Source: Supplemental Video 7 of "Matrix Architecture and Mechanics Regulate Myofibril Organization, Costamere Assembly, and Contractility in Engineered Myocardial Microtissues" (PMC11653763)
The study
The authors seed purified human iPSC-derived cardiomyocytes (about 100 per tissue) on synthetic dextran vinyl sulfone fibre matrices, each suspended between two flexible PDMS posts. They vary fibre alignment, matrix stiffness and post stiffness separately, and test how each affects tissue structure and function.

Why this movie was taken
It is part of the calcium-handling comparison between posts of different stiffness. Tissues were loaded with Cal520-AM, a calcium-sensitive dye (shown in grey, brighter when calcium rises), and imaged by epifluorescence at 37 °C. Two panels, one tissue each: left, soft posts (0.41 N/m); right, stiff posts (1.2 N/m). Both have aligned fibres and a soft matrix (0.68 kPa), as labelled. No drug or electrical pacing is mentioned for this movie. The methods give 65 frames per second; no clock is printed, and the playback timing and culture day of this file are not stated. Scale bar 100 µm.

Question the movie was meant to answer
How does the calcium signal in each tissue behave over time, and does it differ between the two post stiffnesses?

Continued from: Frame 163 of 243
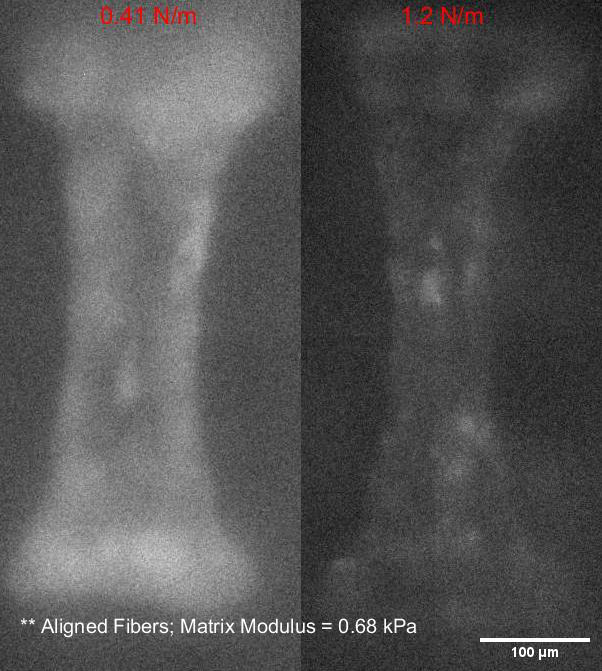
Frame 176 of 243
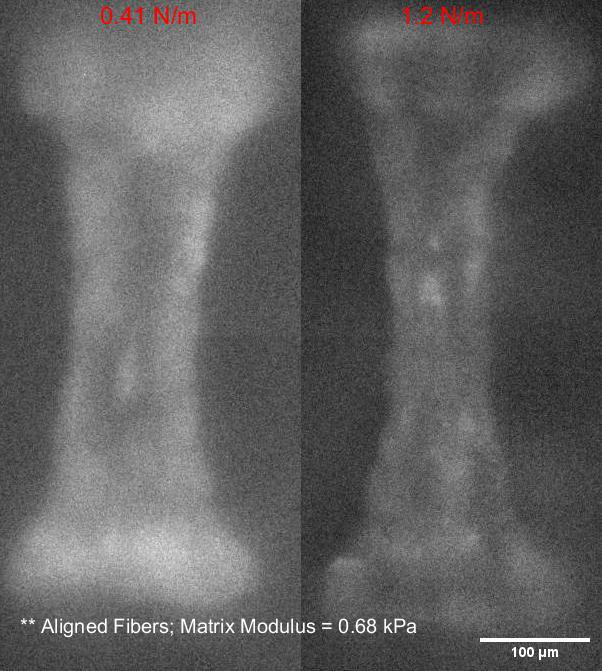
The stiff-post tissue starts its third recorded beat. It rests through frame 173, rises faintly at 174, then by frame 176 Cal520 has climbed along the strip and at both post ends, with neither end visibly leading, again consistent with near-simultaneous L-type calcium entry and ryanodine receptor release. The onset falls within a frame of the predicted 175, so its two cycles are both about 71 frames (roughly 1.1 s if every camera frame is kept). That regularity points to a steady pacemaker. The lower clusters again blend into their brightening surroundings.

The soft-post tissue completes most of its upstroke within a few frames of 163, creeps up to a broad crest at about frames 170 to 176, and shows no decay yet. Meanwhile both post ends and the elongated mid-strip cell move toward the middle of the strip, by about 3 µm at the ends by frame 176. This begins only after most of the calcium rise and repeats the shortening of the previous beat, as expected if myofilament force follows calcium and bends the soft posts.

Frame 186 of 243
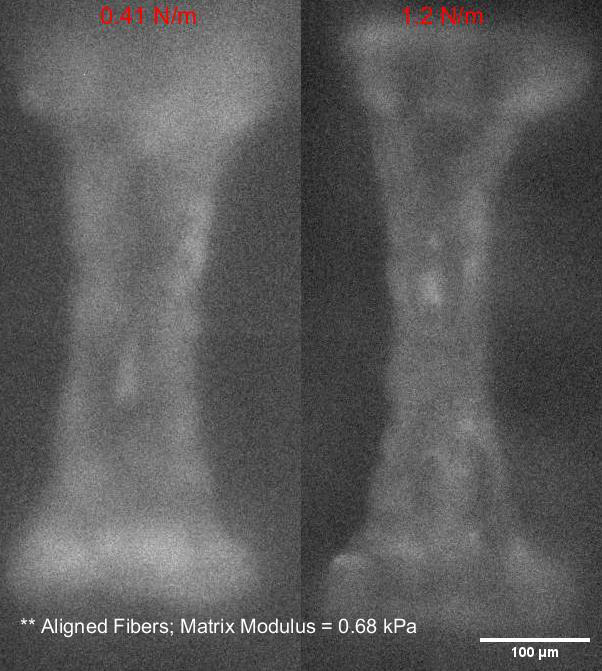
The soft-post tissue leaves its calcium peak and begins clearing its second recorded beat. Cal520 signal slips after about frame 179 and falls steeply along both flanks and at both post ends by 184 to 186, with neither end leading. SERCA and the sodium-calcium exchanger have probably overtaken calcium entry and ryanodine receptor release across the whole strip. The steep fall begins about 21 frames after onset (roughly 0.3 s if every camera frame is kept), as in its previous beat and only a frame or two later than in the stiff-post tissue.

Shortening peaks here: the post ends are closest at about frames 180 to 184, each about 4 µm inward, and have just begun to part by 186, so relaxation starts as calcium falls. The elongated mid-strip cell re-emerges as its neighbours dim.

The stiff-post tissue completes its third upstroke by about frame 179 and sags slightly through frame 186, matching its earlier beats. Its post ends have moved more than a micrometre inward, again behind calcium.

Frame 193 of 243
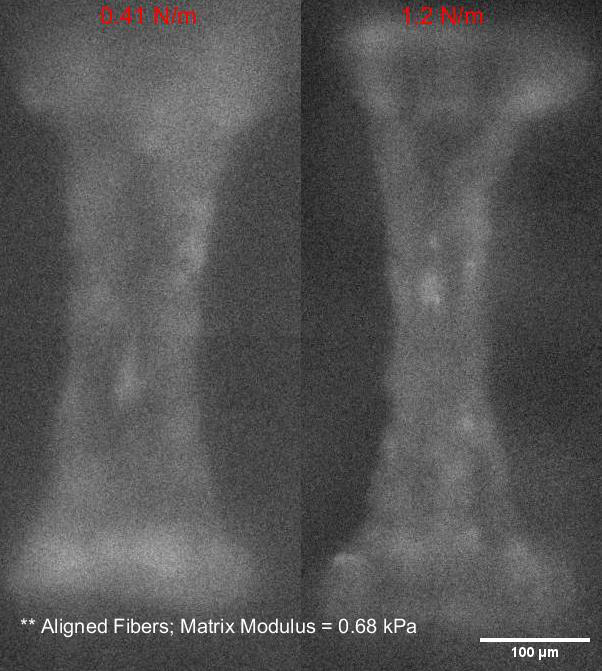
The soft-post tissue is in the main clearance phase of its second recorded beat. Cal520 falls quickly along both flanks and at both post ends, with no region clearly lagging, as expected if SERCA and the sodium-calcium exchanger work in parallel in cells that fired together. By frame 193, about 31 frames past onset (roughly 0.5 s if every camera frame is kept), about a quarter of the rise remains, slightly more than the stiff-post tissue kept at that age. The post ends move most of the way back outward and carry the elongated mid-strip cell with them, so the tissue relaxes as calcium falls.

The stiff-post tissue is at the end of its shoulder: its flanks and post ends dim slightly by frames 191 to 193 and its steady clusters re-emerge, about 18 frames after onset as in its earlier beats. Its post ends are closest now, each about 2 µm inward, so peak shortening again comes roughly 0.3 s after the calcium upstroke.

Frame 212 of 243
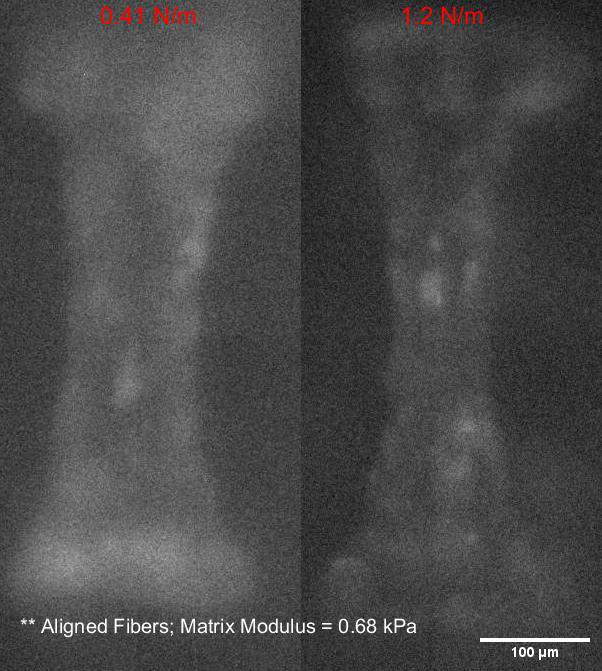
The stiff-post tissue clears most of the calcium from its third beat. Cal520 falls fastest between about frames 195 and 206, along the strip and at both post ends together, then flattens by 209 to 212, near its resting level. SERCA, helped by the sodium-calcium exchanger, is probably removing calcium in parallel across cells that fired together. Its post ends move back out by about frame 208, so relaxation follows clearance. Upstroke to near-rest again takes about 35 frames (roughly half a second if every camera frame is kept), so the transient has now repeated closely three times. The mid-strip and lower clusters keep a steady excess, again fitting a constant component.

The soft-post tissue dims gradually through the tail of its transient and finishes relengthening. At the same age, about 36 frames after onset, it keeps roughly 13% of its rise against 9% in its partner. Part of this lag was already present when its steep fall began, and its decay is only about a tenth slower, so its clearance is slightly rather than markedly slower.

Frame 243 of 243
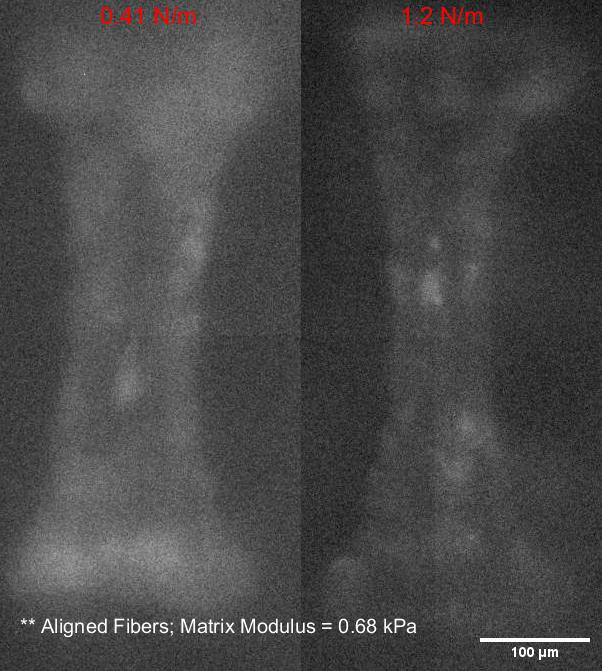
Both tissues end the movie in diastole. In the stiff-post tissue, Cal520 slips marginally after frame 212 and then stays level within noise, while its clusters hold steady. The soft-post tissue drifts down only slightly along its flanks and post ends; its resting level has also fallen a percent or two per cycle, so some of this drift is probably bleaching. SERCA and the sodium-calcium exchanger are probably now just balancing leak and entry. Neither tissue fires, as expected from their earlier cycles, which put both next beats a few frames past the end.

Over the whole movie, each tissue beats spontaneously and regularly, with no resolved conduction delay, and each visibly shortens after every calcium upstroke, about 4 µm per end on soft posts and 2 µm on stiff ones. The soft-post tissue cycles more slowly (about 85 against 71 frames), and its transient has a rounder, later crest and a slightly later and slower decay. Lower load could contribute, but one tissue per condition cannot show that post stiffness is the cause.

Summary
Each tissue couples excitation to calcium and calcium to contraction. In iPSC-derived cardiomyocytes, L-type calcium entry and ryanodine receptor release raise calcium and SERCA takes it back up (PMC3069979), helped by the sodium-calcium exchanger. Here both tissues beat, probably spontaneously, and each brightens along its whole strip with no visible travelling front.

The soft-post tissue begins on the plateau of an earlier beat, falls steeply after about frame 12, rests by frame 76, and fires at frames 77 and 162. The stiff-post tissue fires near frames 33, 104 and 175. If all frames play at 65 per second, the cycles are about 1.3 s (46 beats per minute) and 1.1 s (55 beats per minute). Calcium crests within about 0.1 s on stiff posts and then sags; on soft posts the crest is rounder and comes at about 0.15 to 0.2 s. In both, the steep fall begins at about 0.3 s, and about a tenth of the rise is left at 0.53 s on stiff posts and 0.59 s on soft ones. Both tissues shorten after each upstroke, most at about 0.3 s: each post end moves inward about 4 µm on soft posts and 2 µm on stiff ones, then returns. Force was not measured. Both end at rest.

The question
The movie answers the question partly. It shows clearly that both tissues produce repeated, tissue-wide calcium transients: compare frames 76 and 163 for soft posts, and the resting frames 76 and 163 with frame 104 for stiff posts. The soft-post tissue beats more slowly (one full cycle of 85 frames against two of about 71). Its transient is slightly broader: the crest is later (frames 84–92, against 36–38 and 107–109 for stiff posts), half-decay comes about two frames later after onset, and the decay itself is only about a tenth slower. These differences repeat from beat to beat within each tissue. Its raw signal is brighter, but haze, thickness and dye loading prevent comparing calcium levels. One tissue per condition cannot attribute any difference to post stiffness.

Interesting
First, a few cells or clusters, including the elongated mid-strip cell on soft posts, keep a nearly steady excess while their neighbours cycle. They could be dying, calcium-overloaded or holding compartmentalised dye. I am confident that much of their signal is steady, but not of the cause. A viability stain, a ratiometric calcium indicator and confocal imaging would separate these.

Second, neither end of either strip clearly leads. If onset crosses roughly 0.4 mm within one 15 ms frame, conduction is at least about 3 cm/s, which suggests good gap-junction coupling; some other iPSC-cardiomyocyte tissues exceed 10 cm/s, too fast to follow at such frame intervals (PMC13628578). A mid-strip pacemaker would halve the bound. I am fairly sure of the synchrony, not of the mechanism. Faster voltage imaging with point pacing, with and without a gap-junction blocker, would test it.

Third, the tissue that shortens about twice as far also has the rounder, longer calcium transient. A longer action potential could cause this, since the two durations correlate in these cells (PMC6078349). So could calcium leaving the myofilaments as they shorten, or simply the shortened strip concentrating dye in the image; this is tentative. Pacing many tissues at one rate, with and without blocking contraction, would separate these.

